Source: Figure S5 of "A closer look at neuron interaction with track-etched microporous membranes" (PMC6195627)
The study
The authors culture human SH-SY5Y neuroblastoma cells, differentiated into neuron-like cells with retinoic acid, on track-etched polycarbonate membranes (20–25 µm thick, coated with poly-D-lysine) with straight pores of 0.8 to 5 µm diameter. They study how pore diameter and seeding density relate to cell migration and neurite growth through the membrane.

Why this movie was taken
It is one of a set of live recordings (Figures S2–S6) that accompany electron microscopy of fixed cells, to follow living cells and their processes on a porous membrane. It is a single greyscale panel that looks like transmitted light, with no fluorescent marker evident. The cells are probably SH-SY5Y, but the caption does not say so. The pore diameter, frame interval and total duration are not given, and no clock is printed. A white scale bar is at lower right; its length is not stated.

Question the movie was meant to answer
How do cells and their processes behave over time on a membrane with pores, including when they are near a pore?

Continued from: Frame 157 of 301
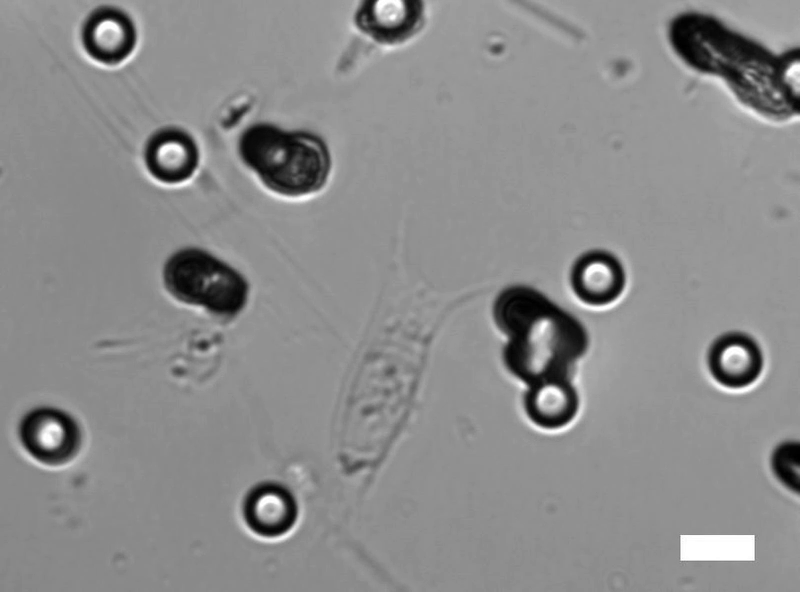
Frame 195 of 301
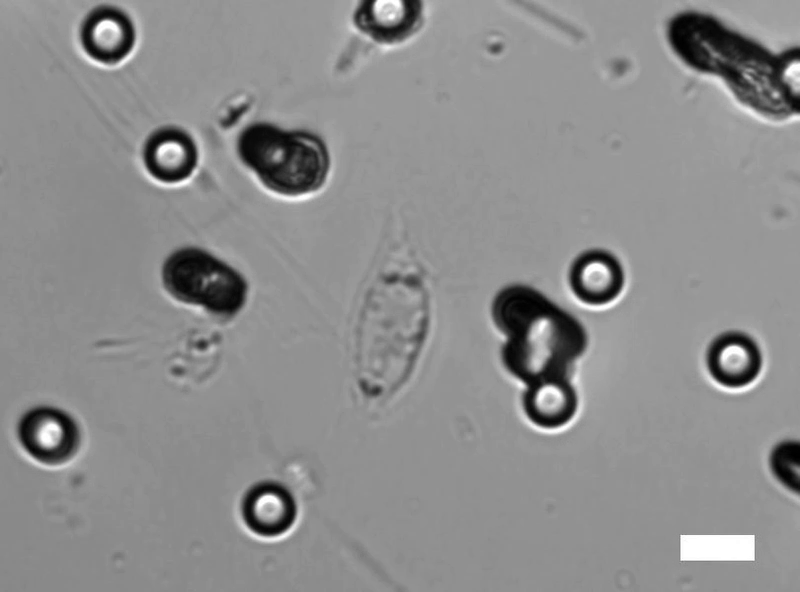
The cell resolves its two-armed front into one: the arm over open membrane becomes the leading end, and the arm toward the fused pores is withdrawn. That arm frays into fine strands by frame 163, shortens to stubs around frames 176–182, extends briefly again at about 186–190 and is barely visible now, so the rim contact suggested at frame 157 gave no lasting hold. Probably its adhesions failed and its actin was disassembled, while the other arm kept its grip and widened into a pale, tapered lamella.

The rear follows the new front, fastest around frames 163–176, and advances farther than the front granules, so the cell shortens into a compact oval. Its dark crescent stays at the rear throughout, as expected if contractility keeps folded membrane and vesicles bunched there. The trailing strands largely fade, so the old hold near the single pore is being given up.

Granules now line the margins and form a bar behind the front, leaving a clearer centre, possibly the nucleus. No pore entry is visible.

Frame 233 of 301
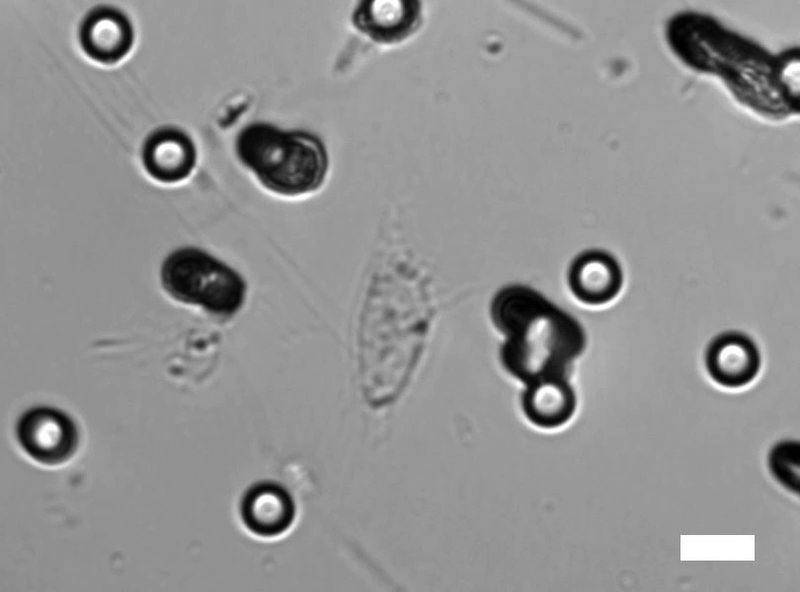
The cell stops migrating and probes sideways instead. Its tapered lamella still points over open membrane, but the front gains little ground and the rear settles slightly backward, so protrusion and contraction are probably near balance.

Fine projections still leave the flank facing the fused pores from the start of this interval. They lengthen to a forked strand by frame 220, shorten to stubs by 227, then extend again at a new angle without clearly reaching the rim. This repeated cycle fits filopodia whose actin assembles and is pulled back when no firm adhesion forms. A dark granule persists near their base, possibly a vesicle cluster or membrane fold.

The bar behind the front separates into granules that scatter into the body by frames 214–227, and the rear crescent thins into a curved rim, suggesting that bunched membrane and organelles are relaxing. Granules now overlie the formerly clear centre, weakening my nucleus reading at frame 195. No pore entry is visible.

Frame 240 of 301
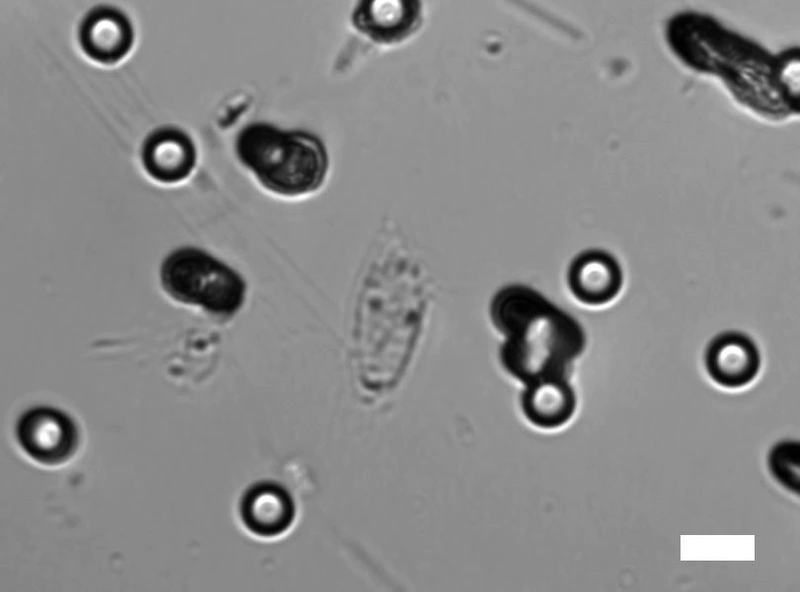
The cell withdraws its latest probe toward the fused pores and draws its rear forward slightly. The forked projection lengthens a little by frame 235, then fades and shortens from frame 237, leaving only a short fringe at the flank. It never clearly reaches the rim, so this is another failed sampling cycle, probably actin being disassembled or pulled rearward without firm adhesion.

The rear margin moves a short way toward the front while the pale tapered tip gains no ground, so the cell becomes slightly more compact. Small beads and faint strands remain behind the rear, probably membrane still held by old attachments. This suggests that contraction now slightly outweighs protrusion, a change from the slight rearward settling at frame 233.

The dark granule at the flank shifts forward with the body, and a second becomes distinct across from it from frame 238; it could be a vesicle cluster gathering or simply coming into focus. No pore entry is visible.

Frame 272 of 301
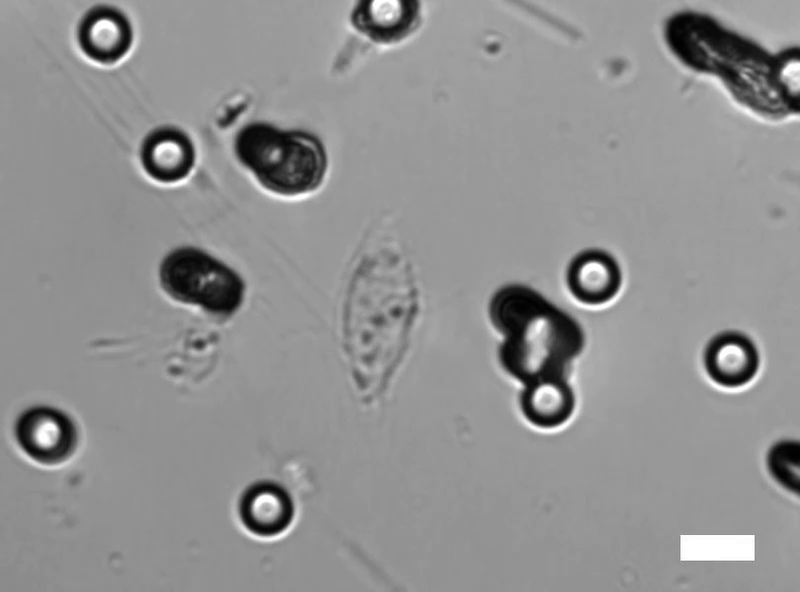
The cell stays in place along its axis and becomes a symmetrical spindle, so the slight dominance of contraction I inferred at frame 240 did not last. The pale front gains almost no ground, while the rear loses its blunt, dark curved rim and tapers to a point by about frames 261–267. Probably the rear is still held by old adhesions, and its bunched membrane is being drawn out between balanced pulls at both ends.

The body also shifts slightly sideways, away from the fused pores. On the flank facing them, fine strands are clearest around frames 256–261, then become short or faint without clearly reaching the rim, so probing there continues but still gives no lasting traction.

The dark granules of frame 240 give way to a bar across the cell by frame 256, which breaks into separate granules by frame 272. This could be a passing membrane fold or organelles shifting inside the cell; neither can be identified without a label. No pore entry is visible.

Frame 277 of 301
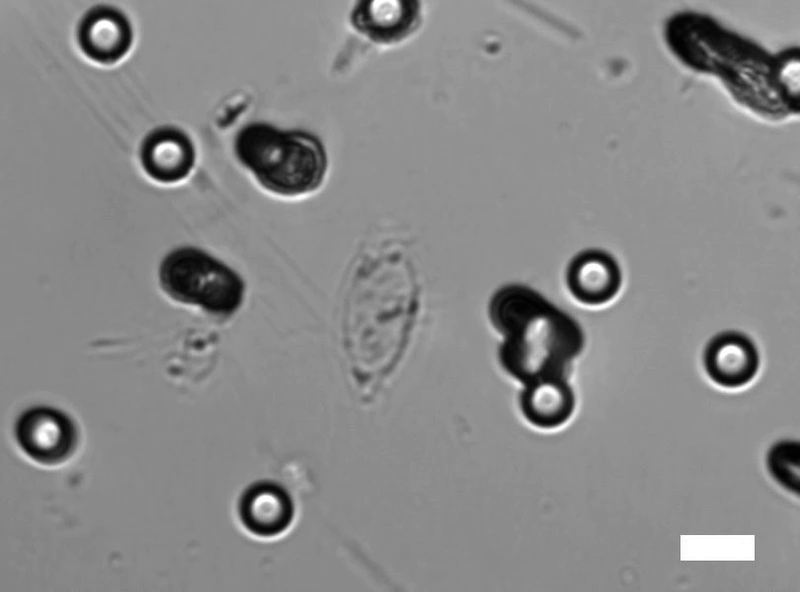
The cell remodels its front without moving. The pale, tapered tip of frame 272 loses its point from about frames 274–275, leaving a blunter end lined with granules. By frames 276–277 short, curved lines lie ahead of it, splayed toward the side facing the fused pores. Probably the narrow protrusion is being replaced by a broader, very thin lamella whose edge folds into ruffles, as happens when actin assembly pushes membrane forward without firm adhesion. Filopodia swinging sideways could look similar. The granule-lined margin gains no ground, so cytoplasm has not followed.

The rear stays pointed and nearly fixed, consistent with adhesions still holding it. Inside the cell, separate granules near the middle align from frame 274 into a short bar reaching the flank that faces the fused pores, while others fade. This resembles the bar at frame 256, so such arrangements recur; organelles gathering or a membrane fold remain equally possible. No pore entry is visible.

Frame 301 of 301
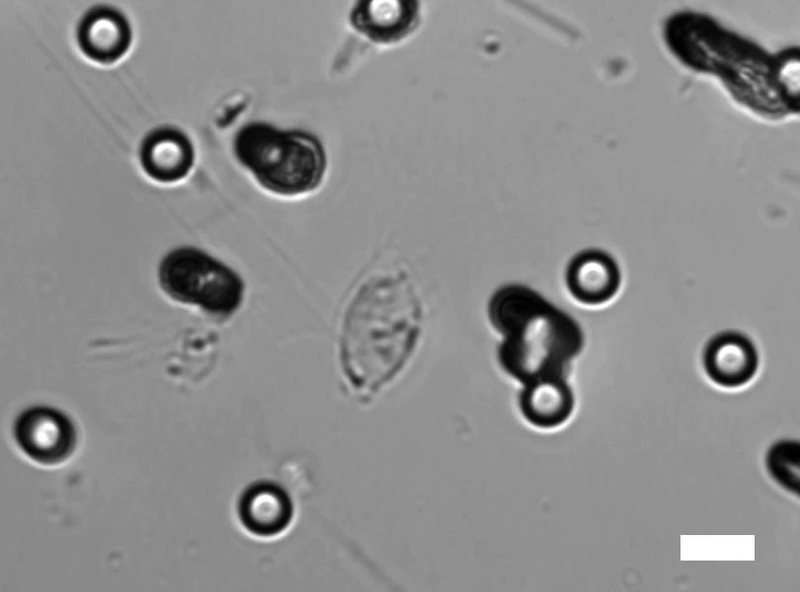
The cell ends the recording by drawing its front back toward a rear that stays fixed. The folded lamella ahead of the granule-lined margin lingers until about frame 293, then shrinks to a few fine strands. The margin itself withdraws slowly at first and faster from about frame 293, so the spindle shortens into a plumper, slightly tilted oval. This supports the reading at frame 277 of membrane ruffling without firm adhesion: actomyosin contraction probably now outweighs protrusion, while the remaining strands could be retraction fibres or filopodia.

The rear point holds its position but broadens late, with a small projection beside it, perhaps the first sign of spreading at that end. The bar inside the cell repeatedly breaks and re-forms as it shifts rearward, which fits organelles moving with the cytoplasm, though folds remain possible.

No pore entry is visible here. Across the movie, this cell probes and apparently touches pore rims, but its visible contacts are temporary and much of its migration crosses the open membrane between them.

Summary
A cell, probably SH-SY5Y, crawls across a pore-pierced membrane. Its migration fits actin-driven protrusion, transient adhesion and actomyosin contraction, though none was labelled. The interval is unknown, so times are frame numbers.

At frame 1 the cell is polarised, its pale neck seeming to meet a pore rim. By frames 13–23 it extends fine projections away from that pore and its body follows. The neck becomes a stretched tail, which lets go and shortens over frames 42–47. The cell then spreads and turns briefly toward the tilted pore (frames 53–61), before migrating past the side of a single pore (frames 61–119). Between frames 119 and 157 it reverses, its old rear forming two arms. By frame 195 the arm toward the fused pores is withdrawn and the one over open membrane leads. The cell then mostly stays in place, probing sideways and changing shape, and ends as a plump oval. Its body travels about five pore-ring widths from its start before reversing, comes back about two, and finishes roughly three from where it began. The granular patch, the long straight line and the faint band never move, so they are probably debris or marks in the membrane.

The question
The movie answers this partly. Near pores, this cell extends processes that apparently touch rims, but none lasts. The first tail releases after frame 41. Three times a process seems to reach the fused pores: an arm that fades by frame 50, a strand present from about frame 70 to 88, and its regrown counterpart, which arrives around frames 125–132 and is shortened to stubs by 176–182. The cell passes beside a single pore (frames 94–119), and its body never visibly enters one. Between pores it migrates, reverses and pauses on open membrane.

One cell, without controls, cannot show whether pores attract, repel or are ignored. Dark rims hide thin processes inside pores, and pore diameter is not given, so its effect cannot be judged.

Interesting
First, the cell reverses by turning its trailing end into a front (frames 119–157). The new arm extends before the old front withdraws, so competing protrusion may trigger the reversal. By contrast, breast cancer cells on narrow adhesive lanes lose their front at the lane end before making a new one opposite (PMC7153896). I am confident of the order here, but not of the cause. Labelling actin and paxillin, or locally activating Rac, could test it.

Second, the tail stays stretched, then shortens within about six frames (42–47), and the cell spreads again by frame 53. Stored tension may be released and freed membrane reused, but withdrawal over several frames fits active contraction too. The sequence is clear, the mechanism a guess. Traction-force imaging with myosin inhibition, or laser-cutting a tail, could test it.

Third, the flank facing the fused pores repeatedly extends and withdraws projections (frames 186–261), after three earlier contacts with the same rim. The pores might bias probing through topography, or that flank may simply be more active. I am unsure. Comparing projection directions across many cells, with and without nearby pores, could separate these, while three-dimensional membrane imaging could reveal hidden pore entry.

